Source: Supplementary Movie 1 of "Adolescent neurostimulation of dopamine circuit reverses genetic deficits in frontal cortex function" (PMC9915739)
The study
The authors use mice with mutations in Arc or DISC1 to study the dopamine input to frontal cortex, neuronal activity there, and memory-guided choice in a three-arm Y-maze, and test stimulation of dopamine neurons or axons.

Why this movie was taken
It shows the basic recording method. Left: overhead behavioural video of one adult mouse freely exploring the Y-maze (each arm 45 cm long), carrying a cabled head-mounted miniature microscope. Right: simultaneous calcium movie of superficial-layer neurons in the M2 frontal cortex, imaged through a lens above the brain surface. Neurons express GCaMP6s; grey level is ΔF/F, brighter meaning more calcium relative to that pixel's mean. Stated imaging field 900 × 600 µm, focal plane 150–250 µm below the lens; acquired at 30 Hz in 8 min sessions. The movie's genotype, playback speed and covered time are not stated; no clock or scale bar is visible in the frames supplied.

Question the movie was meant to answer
What do individual M2 neurons do while the mouse moves through the maze, and does their activity relate to its position?

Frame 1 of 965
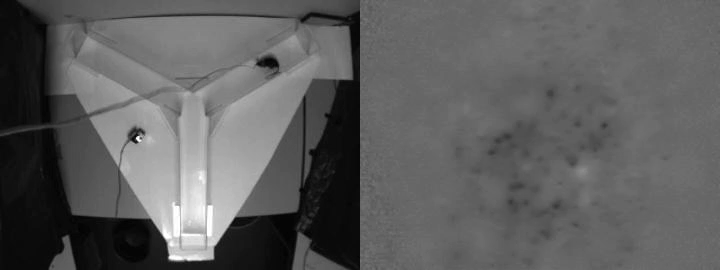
M2 is a frontal motor area whose superficial-layer neurons receive input from other cortical areas and thalamus, along with dopamine axons from the midbrain; work in other rodents links it to planning and choosing actions. When one of these neurons fires, calcium enters through voltage-gated channels and binds GCaMP6s, so its fluorescence rises quickly and then decays over roughly a second or more. The signal therefore reports recent bursts of spiking better than single spikes. The experiment asks which neurons become active as a freely exploring mouse runs, turns and chooses among three arms, and whether that activity follows its place in the maze.

At the start, the mouse is in the outer half of one arm (call it arm A), and most of the visible M2 population is quiet. Dozens of soma-sized spots are darker than their surroundings, meaning these neurons hold less calcium than their own average; they are probably cells that fire at other times in the recording. One diffuse patch is above its mean, probably an active neuron slightly out of focus or a small group with surrounding neuropil. This sparse state fits superficial cortex generally, but one frame cannot tie it to arm A or show whether the mouse is moving.

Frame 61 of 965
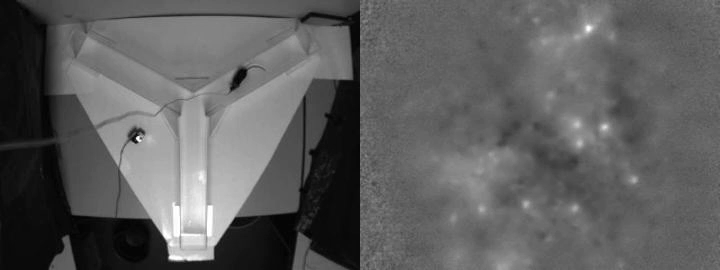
A sparse subset of M2 neurons switches on as the mouse moves inward along arm A, and more join after it stops. The first strong responders light up near the end of the inward move, along with a group at one edge of the field. Others follow while the mouse stays about mid-arm, including a close pair beside the first bright cell; by the end that pair is dimming and the mouse has swung its head and body toward the arm's side wall.

At least three of these cells sit exactly where dark spots lay before, supporting the idea that dark cells are neurons caught between bursts. Many other dark cells stay silent, so recruitment is selective. The staggered onsets argue against a single shared volley or a brain-motion artefact. Cells that stay bright through the pause are probably still spiking or carry slow GCaMP6s decay; unknown playback speed prevents separating these. Locomotion, turn preparation and position all remain possible drivers after one pass.

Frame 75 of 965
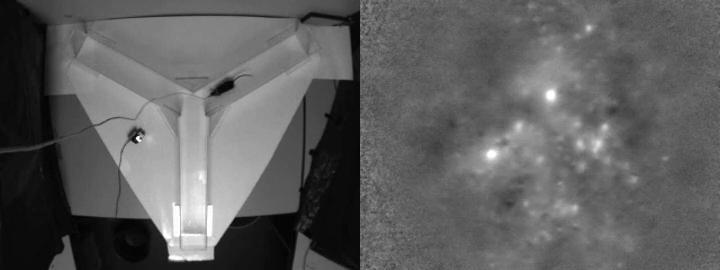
M2 hands activity to a partly different set of neurons as the mouse turns from the side wall to face the junction and edges inward along arm A. Two widely separated cells begin brightening while the mouse has barely moved, climb together over several frames, then stay intense as it lines up with the arm. That climb probably reflects repeated spiking, with calcium adding up faster than GCaMP6s decays, though a saturated display could hide later changes.

A tighter group then joins, largely where the tissue had been below its mean, while the earlier edge cell and several others dim and a neighbouring patch falls below its mean. Opposite changes at one time argue against a global artefact. Small dark spots beside one intense cell remain dark, so recruitment is still selective; the haze around it is probably neuropil or out-of-focus light.

Onset before most of the advance fits reorienting or preparing to move better than place alone, but one instance cannot decide.

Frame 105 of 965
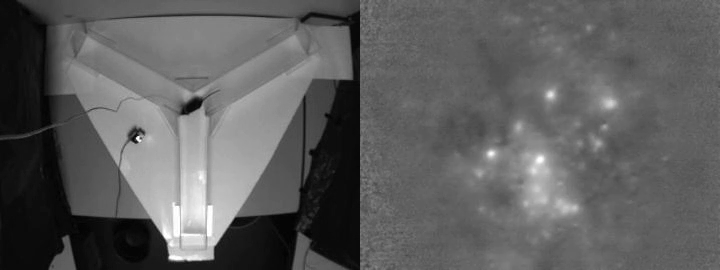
M2 passes activity on again as the mouse walks out of arm A into the junction, where it slows with its body still aligned with arm A and no exit arm clearly chosen. One neuron, below its mean until late in the turn and already climbing as the mouse lined up, rises to the top of the display early in the walk and stays there, so later changes in its firing are hidden. Close neighbours and the tissue beside it follow as the mouse reaches the junction; their shared haze probably mixes neuropil with out-of-focus cells. Last, a distant cell rises beside a patch that had been below its mean.

Meanwhile, the two cells that dominated the turn dim gradually, and the tight group fades too. Their spiking has probably dropped, leaving calcium clearance and slow GCaMP6s decay to carry a lingering signal. That decline during continued walking argues against a simple locomotion drive and fits reorientation or arm position. The newer cells could signal approach to the junction or the upcoming choice; repeat visits would be needed to separate these.

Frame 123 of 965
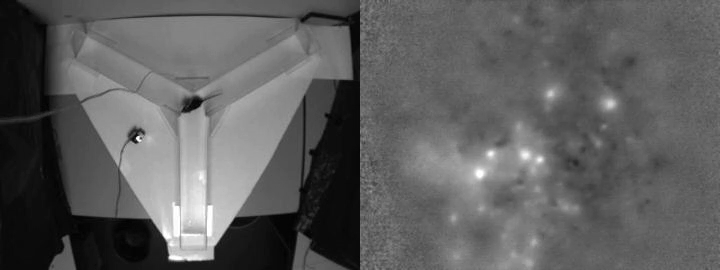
M2 keeps changing its active set while the mouse lingers at the junction, rotating its body slightly but entering no new arm. Walking is therefore not needed to recruit new cells. The distant cell that joined last climbs further before easing. On the far side of the field, a faint neuron beside one of the two cells that dominated the earlier turn brightens abruptly, probably through a burst of spikes, and stays high. Another, next to the cell that rose during the walk, climbs more gradually, then eases slightly, which fits repeated spiking followed by a lower rate. Haze spreads beside the abrupt responder and persists, probably from neuropil or out-of-focus neurons.

The cells and surrounding tissue active on arrival fade, and soma-sized dark spots reappear across the neighbouring region as those neurons fall below their mean. Late in the pause, a separate group begins to brighten at the field edge.

This turnover with little displacement argues against a fixed code for position alone. Small head or body movements, scanning the arms or preparing a choice could drive it, but no exit yet reveals which.

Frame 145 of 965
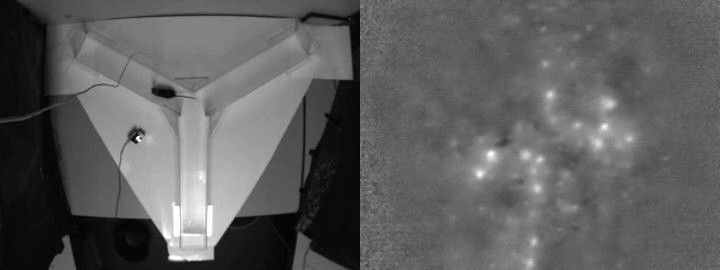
M2 recruits new neurons in two main steps as the mouse commits to an exit, turning away from arm A and walking into a neighbouring arm (arm B). As the turn begins, a broad patch of tissue sinks further below its mean while the edge group brightens. That dip probably reflects less spiking and less neuropil input, though blood-volume changes could add to one-photon darkening. As the body swings toward arm B, a mid-field neuron brightens and stays high. It had also been bright on arrival at the junction and dimmed in the pause, so it may follow moving or turning there rather than the choice itself. A neuron at the dark patch's border climbs gradually throughout, starting before the turn.

The patch then recovers toward its mean during entry. Only once the mouse is inside arm B do several neurons near its border light up almost together, suggesting shared input. Meanwhile the diffuse haze and edge group fade, and one long-bright cell dims while its close neighbour stays bright, so neurons only tens of micrometres apart differ.

The late cluster could signal arm B, renewed walking or the completed turn; a return visit could separate these.

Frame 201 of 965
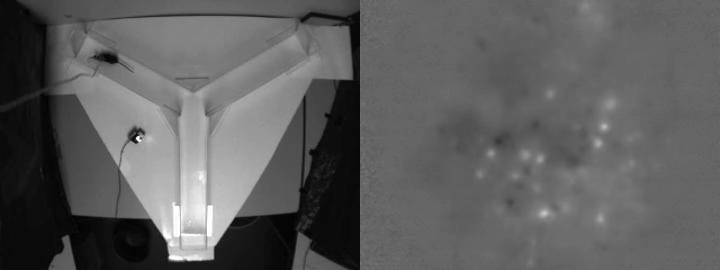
M2 passes from the strong entry response to a sparser sequence as the mouse walks outward along arm B. The late cluster peaks first, while the mouse has barely advanced, with two of its neurons flaring and the surrounding haze spreading. It then declines throughout the walk, which argues against sustained coding of walking or of arm B as a whole and better fits the completed turn or arm entry. The smooth decline probably reflects reduced spiking followed by calcium clearance. The static background texture fades in step, as expected if the field's summed fluorescence is falling too.

Against that decline, single neurons switch on in turn: one among the older active cells as the walk resumes, a distant one that peaks around mid-arm, then another in the outer half. Some small dark spots deepen, so their neurons are probably quieter. Such a sequence could follow distance along the arm, elapsed time or small movements. Choice-selective sequences in mouse parietal cortex during virtual navigation reflected combinations of position and heading (PMC6300355), but one pass cannot show place tuning here.

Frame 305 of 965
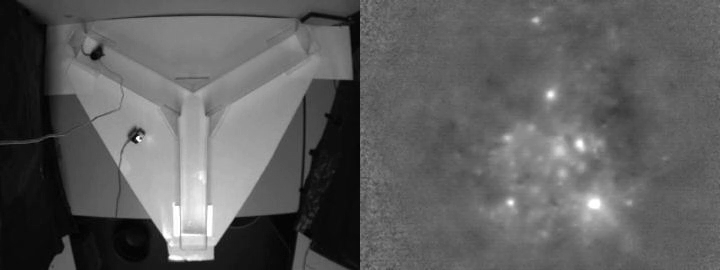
M2 shifts from activating a few neurons in turn to a broad recruitment as the mouse stops walking and turns around at the outer end of arm B. One neuron flares as the mouse reaches the end, then dims gradually through the turn, which fits a burst followed by falling spiking and slow GCaMP6s decay. A second, farther out, does the same while the mouse stands across the arm. A third, one of the two that dominated the earlier turn toward the junction in arm A, fires strongly again as the mouse curls tightly, so it may follow reorientation rather than one place.

Many neurons and the surrounding haze then brighten together while the mouse stays compact at the end. One sits where a dark spot had persisted, strengthening the reading of dark spots as quiet neurons. A neighbouring patch darkens, arguing against a purely global artefact, though head movement could contribute.

Such different activity in nearly one place points beyond position, probably to turning, posture or preparing to return; grooming or rearing cannot be excluded.

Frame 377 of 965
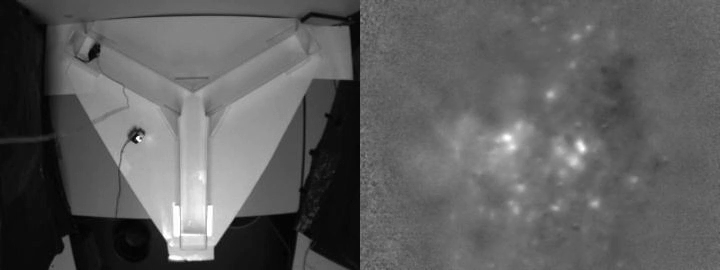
M2 lets the broad end-of-arm response subside, then recruits a new set of neurons while the mouse stays at the outer end of arm B, making only small shifts in posture. Early on, two neurons at the lower border of the active cluster flare and the close bright pair intensifies. The dominant neuron of the previous response dims steadily throughout, which fits falling spiking followed by calcium clearance and slow GCaMP6s decay.

After this lull, a neuron beside the pair rises, peaks and begins to fade. Across the cluster, a weakly active neuron brightens strongly, followed by a close neighbour and spreading haze, probably neuropil and out-of-focus cells. Distant neurons also appear late, while another region sinks below its mean, so the second wave is not simply a global brightness change.

Two successive ensembles in almost one place weaken a purely positional explanation. Head movements, grooming, sampling the arm end or preparing to leave could drive them; the overhead view cannot separate these.

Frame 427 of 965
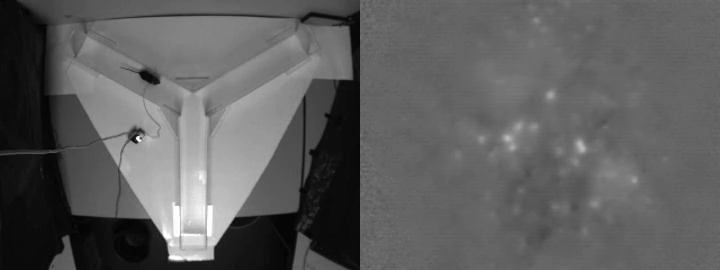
M2's second end-of-arm ensemble peaks as the mouse uncurls to leave, then falls back to a sparse set as it walks inward along arm B. Early in the turn, neurons along the lower border flare and haze spreads beside the cluster, probably from neuropil and out-of-focus cells. Most of this fades once the mouse lines up with the arm and walks, probably as spiking drops and calcium clears. The close bright pair dims more slowly, so it may still be firing.

A few neurons depart from this trend. One near the cluster's upper edge brightens during the turn and persists; another, lower down, appears as walking begins, then fades. Around mid-arm, a weakly active distant neuron and its surroundings brighten while central tissue sinks below its mean.

A turn-related peak followed by decline during walking has now recurred, favouring reorientation over locomotion as a driver of the broad response. The static background texture weakens in step with the ensemble, which fits a real fall in the field's summed fluorescence.

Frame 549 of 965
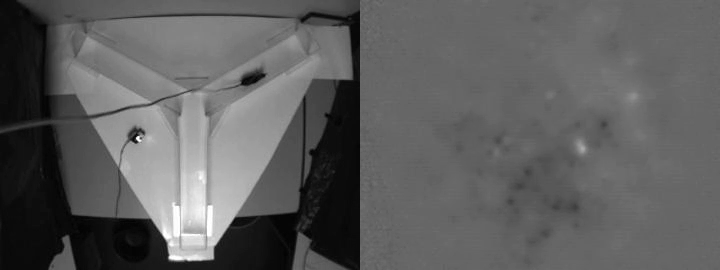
M2 falls to its sparsest state for some time as the mouse hesitates near the inner end of arm B, then two neurons dominate as it faces the junction and sets off back into arm A. The active cluster fades as the mouse slows and turns toward the side wall; soma-sized spots and the tissue around them sink below their mean, probably through reduced spiking and neuropil input. The static background texture inverts at the same time, which fits a fall in the field's summed fluorescence.

One neuron that had dimmed brightens as the mouse turns to face the junction and peaks before it crosses, followed closely by a distant cell near the field's side. Both are already weakening during the crossing, while many others stay dark. Just inside arm A, a few cluster cells and nearby haze brighten, only to subside as the mouse walks outward.

The early peak fits facing the junction or preparing to go better than entering an arm. A dip before commitment and a brief response on entry also occurred at arm B. This response is much weaker, however, and the mouse has been in this arm before, so familiarity, arm identity or direction may matter.

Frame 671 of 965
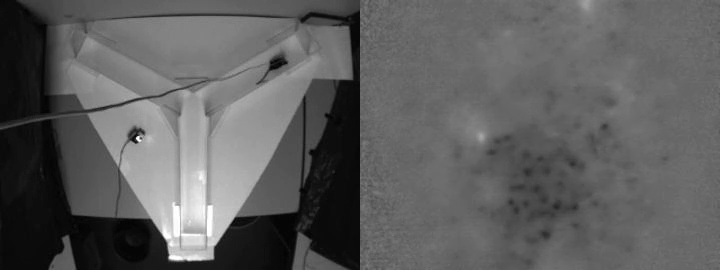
M2 holds the central ensemble quiet while the mouse walks to the outer half of arm A, turns across it toward a side wall, then realigns facing outward without reaching the end. Dozens of neurons that fired in arm B sink below their mean, and the dark region widens and stays dark, too long for a passing motion artefact. Probably both their spiking and the surrounding neuropil input have dropped. The pattern resembles the quiet state at the movie's start, also in outer arm A, but it began at the inner end of arm B, so place alone does not explain it.

The neuron that peaked before the crossing fades through the walk, revives slightly during the turn, then fades out. A neuron on the opposite side of the quiet region flares abruptly with nearby haze as the mouse begins to realign, then dims gradually, fitting a burst followed by calcium clearance. A cell at the field border appears, disappears and returns, but tissue shift could contribute.

This partial turn recruited no broad ensemble, which weakens my earlier preference for reorientation as its general driver. Arm identity, reaching the end, or a full turnaround remain possible.

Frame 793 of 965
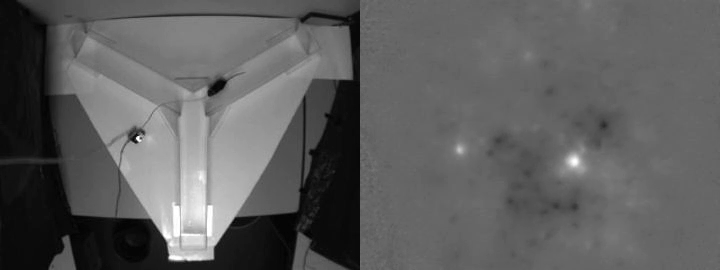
M2 stays mostly quiet as the mouse begins a full turnaround in the outer half of arm A, then fires a few neurons strongly as it completes the turn and walks back toward the junction. One neuron at the quiet region's border flares before the main turn and fades. As the mouse swings across the arm, central neurons sink deepest while a distant neuron and the upper tissue around it brighten. The static background texture is inverted most strongly here, which fits the lowest summed fluorescence of the movie, so the dip probably reflects a real loss of spiking and neuropil input. Central cells then partly recover.

Once the mouse faces inward, a neuron on one side of this region lights up intensely. As it dims, a small group on the opposite side, already rising, becomes dominated by one neuron, about where a dark spot had been. Both dim near the junction, fitting bursts followed by calcium clearance, while several central cells stay below their mean.

A full turnaround therefore does not by itself recruit the broad ensemble seen in arm B. Reaching the arm's end, arm identity or unseen behaviour remain possible, while these few cells could signal turn completion, inward heading or position.

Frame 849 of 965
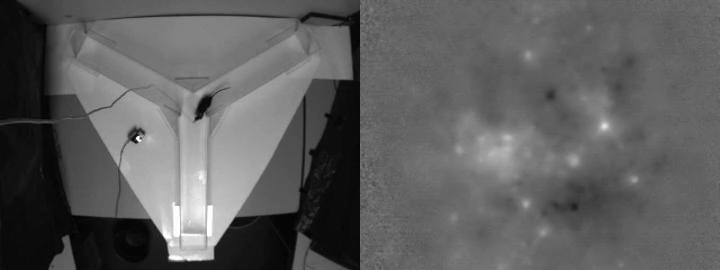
M2 repeats its dip-then-recruitment pattern as the mouse pauses at the inner end of arm A, then starts turning its head and forebody into the third arm, which it has not yet visited in this movie. During the pause the previously dominant neuron fades steadily, fitting calcium clearance after its burst, while dozens of central neurons sink below their mean, probably as spiking falls.

Recruitment then comes in steps. Two neurons outside the quiet region light up while the mouse has barely moved, followed by another near its lower border. As the head swings in, the darkest neuron on one side flips to bright, and a dark group opposite gives way to bright cells and haze. That haze starts beside the group while its somata are still dark, so neuropil input may lead their firing. Cells along the lower border stay dark, arguing against a global artefact, even though the field's summed fluorescence is rising.

This third dip before an arm entry, with recruitment starting before the body is inside, favours preparing or making the turn over arm position alone.

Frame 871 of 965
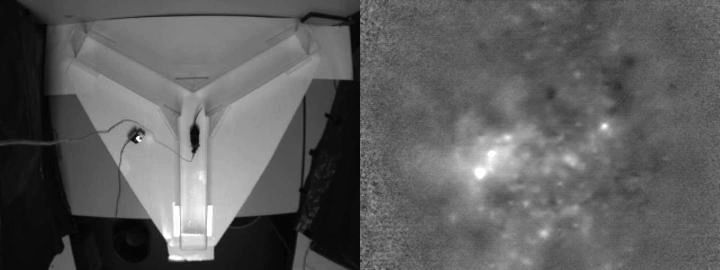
M2 completes its entry response as the mouse brings its whole body into the third arm, lines up with it, walks outward and begins to slow. In the group that was mostly haze when the head swung in, one neuron brightens abruptly and a neighbour strengthens. This fits my guess that neuropil input led the somatic firing. A third neuron, indistinct until the body is inside, then switches on and climbs to become the brightest, probably through repeated spiking. A diffuse patch above them rises and fades meanwhile, so even this haze is not one uniform wave.

Neurons along the dark lower border, which had stayed silent, recover toward or above their mean, while some cells that fired during the pause dim. One dark neuron above stays dark, so recruitment remains selective. The fine streaks across the field are static background structure that stands out when summed fluorescence is high, so they do not represent new firing.

Staggered onsets from turn through entry suggest a sequence rather than one arm-entry signal. Progress along the arm, completing the turn and elapsed time remain confounded.

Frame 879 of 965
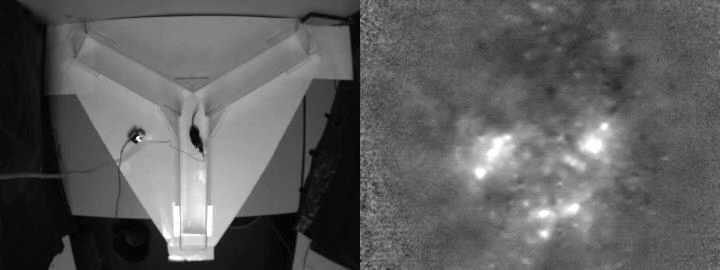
M2 enlarges its entry ensemble as the mouse stops advancing just inside the arm and swings its head and forebody toward a side wall. Two neurons along the lower border, among those that had only recovered toward their mean, brighten first and keep climbing, which fits repeated spiking. A patch across the cluster then goes from faint haze to one of the strongest signals; it is wider than a single soma, so it is probably several neurons plus neuropil and out-of-focus light. In the bright group opposite, the gap between neighbouring neurons fills in.

Both new responses are faintly visible while the body is still straight, so they may precede the head swing, though small head movements could be missed. A cell beside the patch and a central one hardly change while the tissue above darkens, so this is not a uniform brightness shift.

Because recruitment grows with almost no forward progress, distance along the arm becomes a weaker explanation than reorienting, stopping or time since entry.

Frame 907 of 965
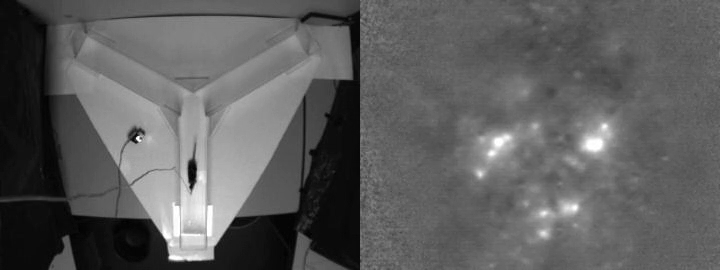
M2's entry ensemble peaks as the mouse straightens from the side wall, then declines as it walks to about mid-arm. Its members turn over at different times. In the first group, the neuron that had become brightest weakens from the start, while its neighbours hold or still grow until the mouse is nearly straight. One lower-border neuron dips early and briefly recovers. The patch opposite and the other border neurons hold near their peak through realignment. These holders probably continued spiking after the first neuron's rate fell, although saturation hides the patch's true peak.

Once steady walking begins, both groups shrink and the central pair fades, fitting less spiking, calcium clearance and slow GCaMP6s decay. The patch's core and several somata remain bright. One small neuron between the groups becomes distinct late, so the decline is not uniform. The static background texture fades with them, which fits a real fall in summed fluorescence.

As in arm B, the response peaks near entry and falls during outward walking. This strengthens the link to entry or reorientation over sustained walking or arm identity, though elapsed time and position near the junction remain confounded.

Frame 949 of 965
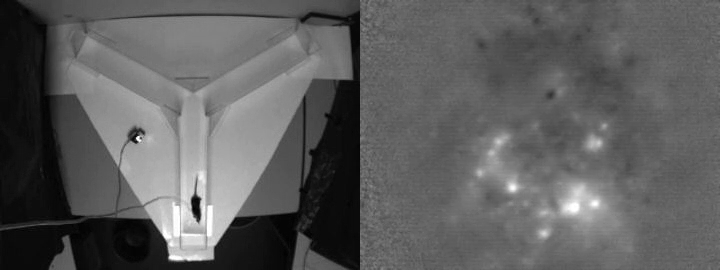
M2 lets its entry ensemble fade and builds a new one along the lower border as the mouse walks into the outer part of the arm, veers toward a side wall, slows, then straightens and continues outward. The strong patch dims steadily through all these movements, which fits reduced spiking plus calcium clearance, and resolves into two adjacent lobes, supporting my guess that it held several neurons. The group opposite dims too, but one of its neurons rebounds slightly as the new ensemble forms, so it probably fired again.

Near the lower border, haze spreads first while the mouse is still walking straight. Distinct neurons follow as it realigns: one beside the haze lights up, then an existing border neuron intensifies and another flares across the cluster, within tissue that had been below its mean. Haze leads somata again, probably as neuropil input or out-of-focus cells. Darkening of the upper tissue argues against a uniform brightness shift.

This second ensemble weakens any reading of M2 as signalling entry alone. Outer-arm position, realignment and approach to the arm's end remain confounded.

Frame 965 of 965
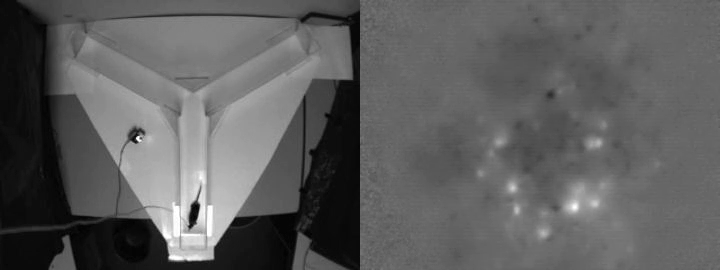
M2 lets its second ensemble decline as the mouse advances a short way toward the arm's end and angles its body slightly, while one new neuron switches on. Haze around the strongest lower-border cells shrinks faster than their somata dim, and a small dark spot emerges beside them. Neuropil input has probably dropped while these neurons keep some spiking or residual calcium. The older groups continue to fade and central tissue sinks further below its mean, while the upper tissue stays dark.

Against this decline, a neuron indistinct from its surroundings brightens late, close to a cell that is only fading, which fits a fresh burst. No broad haze precedes it, so haze leading somata is not a general rule here.

The ensemble falls during continued outward movement, making steady walking a poor explanation for it. The movie ends before a turnaround, so it cannot show whether the broad end-of-arm response recurs. Overall, individual M2 neurons fire selectively around movements and locations, but these few passes cannot establish position tuning.

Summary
Superficial M2 neurons receive cortical, thalamic and midbrain dopamine input. When they fire, calcium enters and GCaMP6s brightens, then fades slowly, so the movie reports recent bursts. With playback speed unknown, times are frame numbers; isolated events fell to half in about 16–48 frames. Each frame's average grey is held constant, so overall activity is hidden and slight darkening elsewhere is forced when many cells brighten. The dips described here are much larger than that.

M2 was mostly quiet in outer arm A (frame 1), then passed activity between small groups as the mouse moved inward, reoriented and paused at the junction (61–123). Several cells fired together on entry to arm B (145) and declined during the outward walk (201). Two ensembles followed at its end (305–427). The central population fell quiet before the mouse left arm B and through most of its return to arm A (471–793). A strong ensemble built up on entry to the third arm (849–907), faded, and gave way to a second along the lower border (949–965). Most responses probably combine repeated spiking, calcium clearance and neuropil signal.

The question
Partly. The movie clearly shows that individual M2 neurons fire selectively, in changing groups, as the mouse moves (61–145, 849–965). Activity often changes around arm entry, turning or pausing, and usually declines during steady walking (201, 907). In rats, neurons in visual, auditory, somatosensory and motor cortex also represent actions such as turning and rearing (PMC10319800). Position alone is insufficient, because different ensembles appeared with little displacement at the junction (105–123) and at arm B's end (305–377).

A relation to position is still possible. The quiet pattern in outer arm A recurred (1 and 671, correlation 0.64), but it closely matched one at arm B's inner end too (471 and 601, 0.87). Entries to arm B and the third arm were only weakly alike (151 and 879, 0.32). Among moments more than 150 frames apart, patterns within roughly 6 cm of each other were no more similar than those farther apart (median correlations −0.03 and −0.15 to 0). With one or two passes per arm, this cannot establish or exclude place tuning. The movie also shows nothing about dopamine or genotype.

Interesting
First, some neurons recur across places. One lit during the inward walk in arm A (15), on entering arm B (143) and on turning into the third arm (845), yet stayed dark on return to arm A (525–549). Another lit at a turn in arm A (65) and while curling at arm B's end (277), but stayed dark in the third arm. These fit movement or context better than one location. I have moderate to high confidence in the matching and low confidence in the tuning. Test with registered cells over many visits, modelling position, heading, posture and speed.

Second, neurons dipped before or around three arm entries: a local patch before arm B (131), and the wider central population before the return to arm A (471) and the third arm (829). This could reset the network before a choice. Confidence is low to moderate, since blood volume and motion may contribute. Test with raw traces, a calcium-independent control channel, and trials with and without commitment.

Third, haze preceded bright somata twice (841–853, 913–945) but not always (965). Local input could lead firing. Confidence is low, because out-of-focus cells look similar. Test with two-photon imaging of labelled axons and M2 somata.

